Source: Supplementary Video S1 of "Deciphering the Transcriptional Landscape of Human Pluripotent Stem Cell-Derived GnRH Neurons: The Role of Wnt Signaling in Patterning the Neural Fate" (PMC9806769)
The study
The authors differentiate human pluripotent stem cells into neurons that make gonadotropin-releasing hormone (GnRH), using dual-SMAD inhibition (days 0 to 10), then FGF8 (days 11 to 20), then the Notch inhibitor DAPT (from day 21). They study which cell types arise in these mixed cultures and how they behave.

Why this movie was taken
It is live imaging of the late stage of differentiation. Cells carry a GNRH1-tdTomato reporter, so red marks cells expressing GNRH1, the GnRH neurons; other cells are seen only in the grey transmitted-light image. Cells were replated on day 20 in a 96-well plate and given 20 µM DAPT from day 21. An IncuCyte S3 took one image per hour. The paper says filming ran from day 22 to day 26; the clock in this single-panel clip runs from 0 to 19 h, and which part of that period it covers is not stated. Scale bar 200 µm.

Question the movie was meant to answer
Do the cells in the culture, red and unlabelled, change position or arrangement over time, and if so how?

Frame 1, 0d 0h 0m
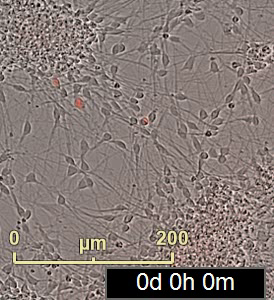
This culture is a mixed population of human neural progenitors and young neurons, patterned by FGF8 and then pushed out of the progenitor state by DAPT. DAPT inhibits γ-secretase, so Notch is not cleaved, its Hes-type targets fall, and progenitors tend to leave the cell cycle and become neurons. Only some become GnRH neurons, which the GNRH1-tdTomato reporter marks. In the embryo, GnRH neurons are born in the nasal region and migrate along axons into the forebrain, so motility is part of their normal biology. The film asks whether they and their unlabelled neighbours move or rearrange here.

At the start, the cells are already unevenly distributed. Many are packed into dense, multilayered aggregates, while others lie singly or in short chains between them. Many of these scattered cells have small, tapered bodies with one or two long processes, a shape typical of young or migrating neurons. Fine neurites cross the gaps and form bundles that could serve as tracks or tethers. Three clearly tdTomato-positive cells sit in the loose stream of cells linking two large aggregates, one close to an aggregate's edge. The faint diffuse signal within the aggregates may be out-of-focus GnRH neurons or autofluorescence. A single frame cannot show whether cells are leaving or joining the aggregates.

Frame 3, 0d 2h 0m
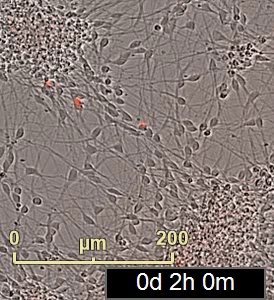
The unlabelled cells are actively rearranging, while the dense aggregates change place much less. In the gaps, many cell bodies shift by one or more body lengths per hour, and a loose group below the central stream breaks up within two hours. Their tapered bodies lie along neurites, so they are probably moving by nucleokinesis, with microtubules and actomyosin pulling the nucleus behind a leading process, though hourly frames make individual identities uncertain. The small cluster moves as a unit, about 20 µm into the field, of which about 5 µm is shared by the whole scene. Its cells therefore adhere strongly enough to travel together, probably pulled by attached neurites.

The GnRH neurons move less. The one at the nearby aggregate's margin shifts roughly 10 µm, but the aggregate's interior shifts almost as far the same way, so the cell is probably carried with it. The other two show little or no consistent net displacement. Cells between the two large aggregates now form a straighter strand. The interiors of those aggregates lie about 10 µm farther apart than at the start, so the strand may be straightening under stretch rather than by drawing them together. Net recruitment into them is not yet clear.

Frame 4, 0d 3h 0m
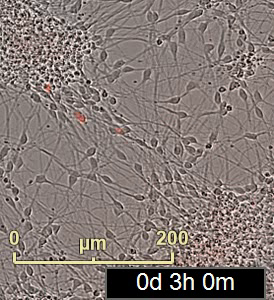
One GnRH neuron is now clearly migrating. With only three bright tdTomato-positive cells, they can be matched fairly safely. The one farthest from the upper aggregate travels about 30 µm along the strand toward it, almost at right angles to the 10-16 µm shift that the aggregates and most cells share this hour, so this is its own movement. The middle one shifts 15-20 µm in the direction of that shared shift, which leaves only 5-7 µm of its own, too little to call directed migration in one hour. The third, at the aggregate's margin, is displaced only about 6 µm and so lags the shared shift, which places it slightly closer to the aggregate's interior. A fast run by one cell beside nearly stationary ones fits individual migration along shared neurites, with pauses and bursts, as GnRH neurons show in nasal explants, where their axon-guided migration is saltatory (PMC4245908).

Unlabelled cells crowd more tightly where the strand meets the upper aggregate, and a straight neurite bundle now runs into the lower one. Traction or neurite tension probably contributes, but one hour cannot establish net recruitment.

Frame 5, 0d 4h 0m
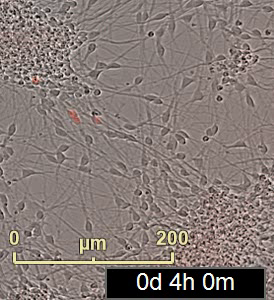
The GnRH neurons keep migrating individually along the strand. Much of the scene, including the dense aggregates, shifts about 10-15 µm the same way this hour, which probably includes stage repositioning, so spacing between cells is the safer measure. The middle tdTomato-positive neuron and the one farthest from the upper aggregate close their gap from about 50 to 30 µm, while the middle one draws about 10 µm farther from the neuron at the aggregate margin. That third neuron stays with the margin, perhaps held by adhesion. Continued convergence supports movement in both directions along shared neurites, probably by nucleokinesis.

The crowd of unlabelled cells at the upper end of the strand has thinned, so last hour's crowding was transient; these cells may have joined the aggregate or dispersed along the strand. Tapered cells now lie along neurites at the lower aggregate's edge, but entry is not resolved. Its diffuse reporter signal looks slightly broader, though focus could explain this.

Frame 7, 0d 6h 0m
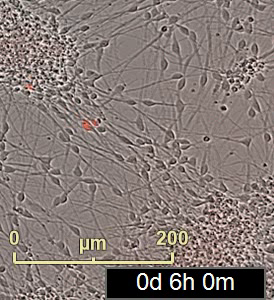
The middle GnRH neuron migrates down the strand until it lies against, or overlaps, the one farthest from the upper aggregate. Their gap shrinks from about 30 to 10 µm, with more progress in the second hour. Measured from the neuron at the aggregate margin, the middle cell gains roughly 20 µm while the farthest stays about 95 µm away. One cell is therefore advancing and the other has largely paused, so convergence this time does not require movement in both directions. Whether they adhere or will slide past each other is not yet clear. The margin neuron remains at the aggregate's edge.

Unlabelled cells keep changing places, and more of them now lie lengthwise in a straighter stream linking the aggregates. Axon bundling and tension probably align these tracks, with cells gliding along them. An elongated cell touches the lower aggregate's tip, but entry is unresolved. That aggregate's diffuse reporter signal does not keep spreading, so the earlier hint of broadening was probably focus.

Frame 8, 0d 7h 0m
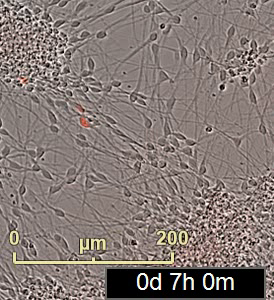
The two GnRH neurons on the strand separate again, so their contact was brief rather than the start of a lasting pair. Their gap widens from about 10 to 18 µm. The larger, brighter one was nearer the upper aggregate and is now the farther of the two, while the smaller, dimmer one has moved roughly 15 µm closer to that aggregate, measured from the margin neuron. The simplest reading is that they slid past each other on parallel neurites, each keeping its own direction. Because they overlapped, an approach followed by one cell backing away remains possible. Both aggregates and the margin neuron shift together by about 10 µm, probably from repositioning, so the margin neuron still shows no independent migration.

Unlabelled cells continue to rearrange. Several rounded or tapered bodies now crowd the lower aggregate's edge, and the elongated cell at its tip is no longer distinguishable. It may have entered or rounded up; net recruitment remains unproven.

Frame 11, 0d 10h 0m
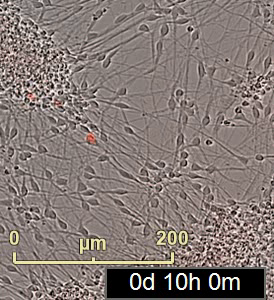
The smaller, dimmer GnRH neuron travels up the strand to the upper aggregate, supporting the earlier reading that the two strand neurons slid past each other. Measured from the margin neuron, which avoids the shared shift of the scene, its distance falls from about 80 to 35 µm. Most of this is one burst of roughly 35 µm between 8 and 9 h, after which it slows at the aggregate's edge. This stop-and-go pattern fits nucleokinesis along neurites, probably slowed by adhesion to crowded cells. It is the clearest case so far of a cell reaching an aggregate, though entry is not shown. The brighter neuron becomes rounder and stays about 93 µm from the margin neuron, so the strand is not simply being reeled in.

Unlabelled cells gather into a tighter knot midway along the strand, with neurites radiating from it, perhaps through mutual adhesion and neurite traction. The crowd at the lower aggregate's edge thins, exposing aligned neurites; those cells may have entered or dispersed.

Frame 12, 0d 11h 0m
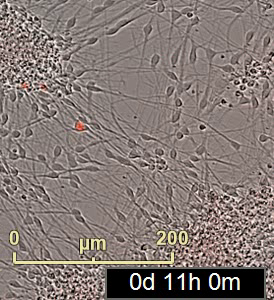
The smaller, dimmer GnRH neuron keeps advancing after reaching the upper aggregate. It closes on the margin neuron from about 35 to 23 µm and now lies at the dense edge, so its slowing there was not a stop. This strengthens the case that it is joining the aggregate, though it could be sliding along the rim or over the top. The brighter neuron gains only about 6 µm on the margin neuron, too little to call directed migration. The whole scene shifts by about 20 µm, so only relative distances count.

The unlabelled knot midway along the strand compacts into a tight cluster of small, rounded cells. Cell-cell adhesion, perhaps through N-cadherin or NCAM, may be outcompeting attachment to the substrate, although some bodies are small enough to be dying cells. The loose fringe beneath the upper aggregate has thinned and its rim is sharper, consistent with cells being drawn in, though entry is unresolved. Straighter, parallel neurites now span the strand. They do not draw the large aggregates together: the interiors have been moving apart, not closer, since the film began, so the neurites may be straightened by stretch as well as bundled by adhesion.

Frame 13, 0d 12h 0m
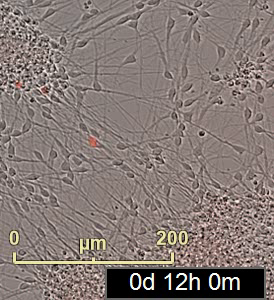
The brighter GnRH neuron resumes migrating down the strand, away from the upper aggregate. Its distance grows by about 20 µm from the dimmer neuron and about 30 µm from the margin neuron, part of which comes from the margin neuron shifting. The lower aggregate barely moves, so repositioning is a poor explanation. After several nearly stationary hours, this burst fits saltatory nucleokinesis along neurites. Its direction matches that cell's early movement, strengthening the view that the two neurons passed each other.

The dimmer neuron stops closing on the margin neuron. Their gap reopens from about 23 to 33 µm, mainly because the upper aggregate draws back about 6 µm from the lower one and carries the margin neuron with it, while the dimmer cell stays in the fringe where the strand meets the aggregate. A cell held firmly in the dense edge should have been carried too, so last hour's case for its entry is weaker.

The unlabelled knot loosens into separate, partly elongated cells, so its compaction was not stable. Reversible adhesion probably competes with traction along neurites.

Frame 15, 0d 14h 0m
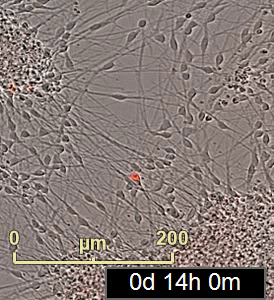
The brighter GnRH neuron makes its longest sustained run of the film so far, migrating down the strand toward the lower aggregate. It moves away from the margin neuron by about 40 µm in the first hour and 30-35 µm in the second, while its distance to the lower aggregate's tip falls from about 155 to 95 µm. Both references agree, so stage repositioning cannot explain the run. At roughly 30-35 µm/h measured against the lower aggregate, it is somewhat faster than the average of about 24 µm/h reported for mouse GnRH neurons in nasal explants (PMC4245908). Its body elongates along the strand, then tapers into what looks like a leading process, although this could belong to an unlabelled neighbour. This fits nucleokinesis along neurites.

The dimmer neuron closes on the margin neuron again, from about 33 to 22 µm, and now lies within the dense edge, where its signal is fainter. The case for joining strengthens, although it could still lie on top.

The unlabelled cells also regroup. Loose cells below the upper aggregate gather into a crowd of rounded bodies with neurites radiating from it. The two large aggregates move about 15 µm apart, while a third dense mass draws in toward the lower one, its free edge shifting about 15 µm. Adhesion and neurite traction probably drive both the gathering and the approach.

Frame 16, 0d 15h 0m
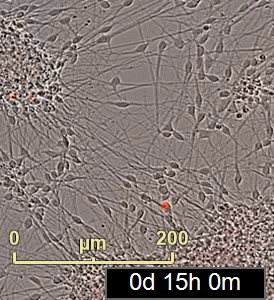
The brighter GnRH neuron keeps migrating down the strand toward the lower aggregate, extending its run to a third hour. It moves about 45 µm farther from the margin neuron and about 35 µm relative to the lower aggregate's interior. The difference arises because the two large aggregates separate slightly and the margin neuron shifts a little deeper, so the migrating cell is not being pulled along by aggregates drawing together. Its body changes from tapered to rounder while it advances. This would fit a nucleus catching up with a leading process, though processes ahead still cannot be assigned to it.

The dimmer neuron stays about 22 µm from the margin neuron, both shifting together, so it now seems held within the dense edge, probably by adhesion.

Among the unlabelled cells, the crowd below the upper aggregate tightens into a small, dense cluster with neurites radiating from it, much like the small cluster present since the start. New clusters can therefore form here within hours, probably by adhesion and neurite traction. Several rounded bodies form a chain beside the brighter neuron; they may be adhering or sharing a neurite track.

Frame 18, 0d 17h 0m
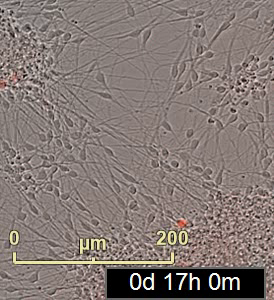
The brighter GnRH neuron completes its crossing and reaches the rim of the lower aggregate, the second tdTomato-positive neuron seen to travel the strand to an aggregate. It moves about 50 µm farther from the margin neuron, roughly 30 µm in the first hour and under 20 µm in the second, while the aggregates keep about the same spacing. It was therefore not carried by their convergence. The slowing probably reflects adhesion and crowding at the rim, as for the dimmer neuron, or just another pause. It remains bright and distinct at the edge, so entry is not shown.

The dimmer neuron changes position beside the margin neuron: their gap narrows from about 22 to 17 µm and it now lies farther into the aggregate. It may be settling deeper, though overlying cells cannot be excluded.

The chain of rounded unlabelled cells does not follow the neuron. Several stay behind as a loose group midway along the strand, so their contact with it was brief. The new small cluster below the upper aggregate persists. The third dense mass draws in by another 20 µm or so and now borders the lower aggregate, which suggests that neighbouring aggregates are merging by adhesion, although labels hide part of the contact.

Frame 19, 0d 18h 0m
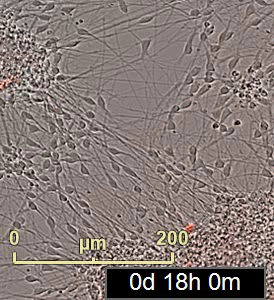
The brighter GnRH neuron stalls at the lower aggregate's rim and is now carried with it. It moves about 11 µm farther from the margin neuron, but the lower aggregate's interior shifts about 9 µm the same way, leaving roughly 4 µm of the neuron's own, against some 15 µm or more in each preceding hour. Its body abuts the dense cells. This fits a nucleus arriving at a crowded border where adhesion holds it. Its signal is smaller and less round, perhaps because neighbours partly cover it, but focus also sharpened this hour, so entry remains unproven.

In the upper aggregate, the dimmer and margin neurons draw closer and their signals nearly merge. The dimmer cell therefore remains with the aggregate, probably held by adhesion, though overlap in depth could mimic contact.

The two large aggregates move almost 10 µm farther apart, and the neurites between them run straight and parallel, consistent with stretch. The third dense mass is now continuous with the lower aggregate along its visible border, so a merger is the likely reading. Tapered unlabelled cells continue to change places along the strand, aligned with its neurites.

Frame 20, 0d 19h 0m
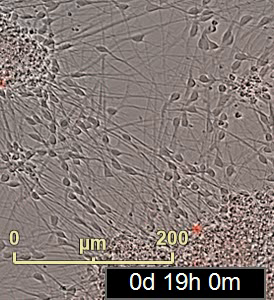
The brighter GnRH neuron still rides with the lower aggregate rather than advancing into it. It shifts 8-10 µm, but the aggregate's interior and a fainter tdTomato-positive spot inside it shift by a similar amount, and the neuron stays about 45 µm from that spot. Adhesion to rim cells is the likely brake. Its signal is rounder and fuller again, so its smaller look at 18 h probably reflected shape or focus, not lasting cover by neighbours. Entry remains unshown.

In the upper aggregate, only one tdTomato signal remains distinct, at the field's edge; the dimmer and margin neurons may overlap, or one may have left view.

Unlabelled tapered cells still redistribute along the strand. Several lie end to end along a bundle toward the lower aggregate, consistent with neurite-guided migration.

Over 19 h, individual cells travel between aggregates that themselves move. The two large aggregates end about 60 µm farther apart, centre to centre, while a third dense mass comes to join the lower one and a small new cluster persists below the upper one. Clustering is therefore local: some groups form and merge, but the culture does not contract as a whole, and many cells stay loose.

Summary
DAPT blocks γ-secretase, lowering Notch signalling and favouring neuronal differentiation. The resulting mixed culture behaves as dense aggregates linked by neurite bundles, along which individual neurons travel.

From 0 to 4 h, unlabelled cells changed places hourly, and two GNRH1-tdTomato-positive neurons on the strand between the two large aggregates approached each other, the dimmer one at first doing nearly all the moving. They met at about 6 h and probably slid past each other by 7 h. The dimmer one reached the upper aggregate by 10 h and lay in its dense edge by 14 h. The brighter one paused, then from 11 to 17 h ran to the lower aggregate, at up to about 35 µm/h, and was held at its rim at 18-19 h. For comparison, mouse GnRH neurons in nasal explants average about 24 µm/h (PMC4245908). This stop-and-go motion fits nucleokinesis along neurites, probably braked by adhesion.

The aggregates also moved. The two large ones ended about 60 µm farther apart, centre to centre. A third dense mass drew in toward the lower one, its free edge moving about 80 µm between 10 and 19 h, and looked continuous with it by 18 h. A mid-strand knot of unlabelled cells tightened at 11 h and then loosened, while a small new cluster formed below the upper aggregate at about 14-15 h and lasted to the end.

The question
Yes, cells change both position and arrangement. Unlabelled cells rearrange throughout, and the brighter GnRH neuron crosses the strand (11, 15 and 17 h), far beyond the shared scene shifts and beyond the aggregates' own separation.

For arrangement, the movie shows local clustering: a new small cluster (compare 11 and 15 h), a third mass joining the lower aggregate (11 and 19 h), and both tracked strand neurons ending at aggregates. It does not show contraction of the whole culture, since the two large aggregates separate and many loose cells remain. Entry into aggregates, net recruitment and behaviour of GnRH neurons generally cannot be established from hourly images of so few labelled cells.

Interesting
1. The two strand neurons take opposite directions along shared tracks. This could mean each follows its own polarity rather than one common attractant. I am fairly sure of the final directions, less sure that they passed each other, since they overlapped at 6 h. Five-minute imaging with sparse nuclear and membrane labels would test it; blebbistatin would test actomyosin dependence.

2. The two large aggregates move apart while a neighbouring mass joins the lower one. Each aggregate may be pulled by stronger neurite traction from outside this field, stretching the strand and straightening its neurites. In mouse olfactory explants, axon bundling reflects a competition between axon adhesion and tension (PMC5478281), so straightness alone does not show that aggregates attract. I am confident of the separation and less so of the merger, because labels hide part of it. Wider imaging, laser cutting of the strand and N-cadherin blockade would test the forces and adhesion.

3. The brighter neuron's tdTomato is about 30% stronger from 10-11 h than at 0-4 h, while the margin neuron's stays roughly level after 3 h. GNRH1 activity, or simply stable reporter accumulation, may rise in that cell. Confidence is low, since cell rounding and focus also change the signal. A constitutive second fluorophore, z-stacks and GNRH1 RNA FISH would test it.

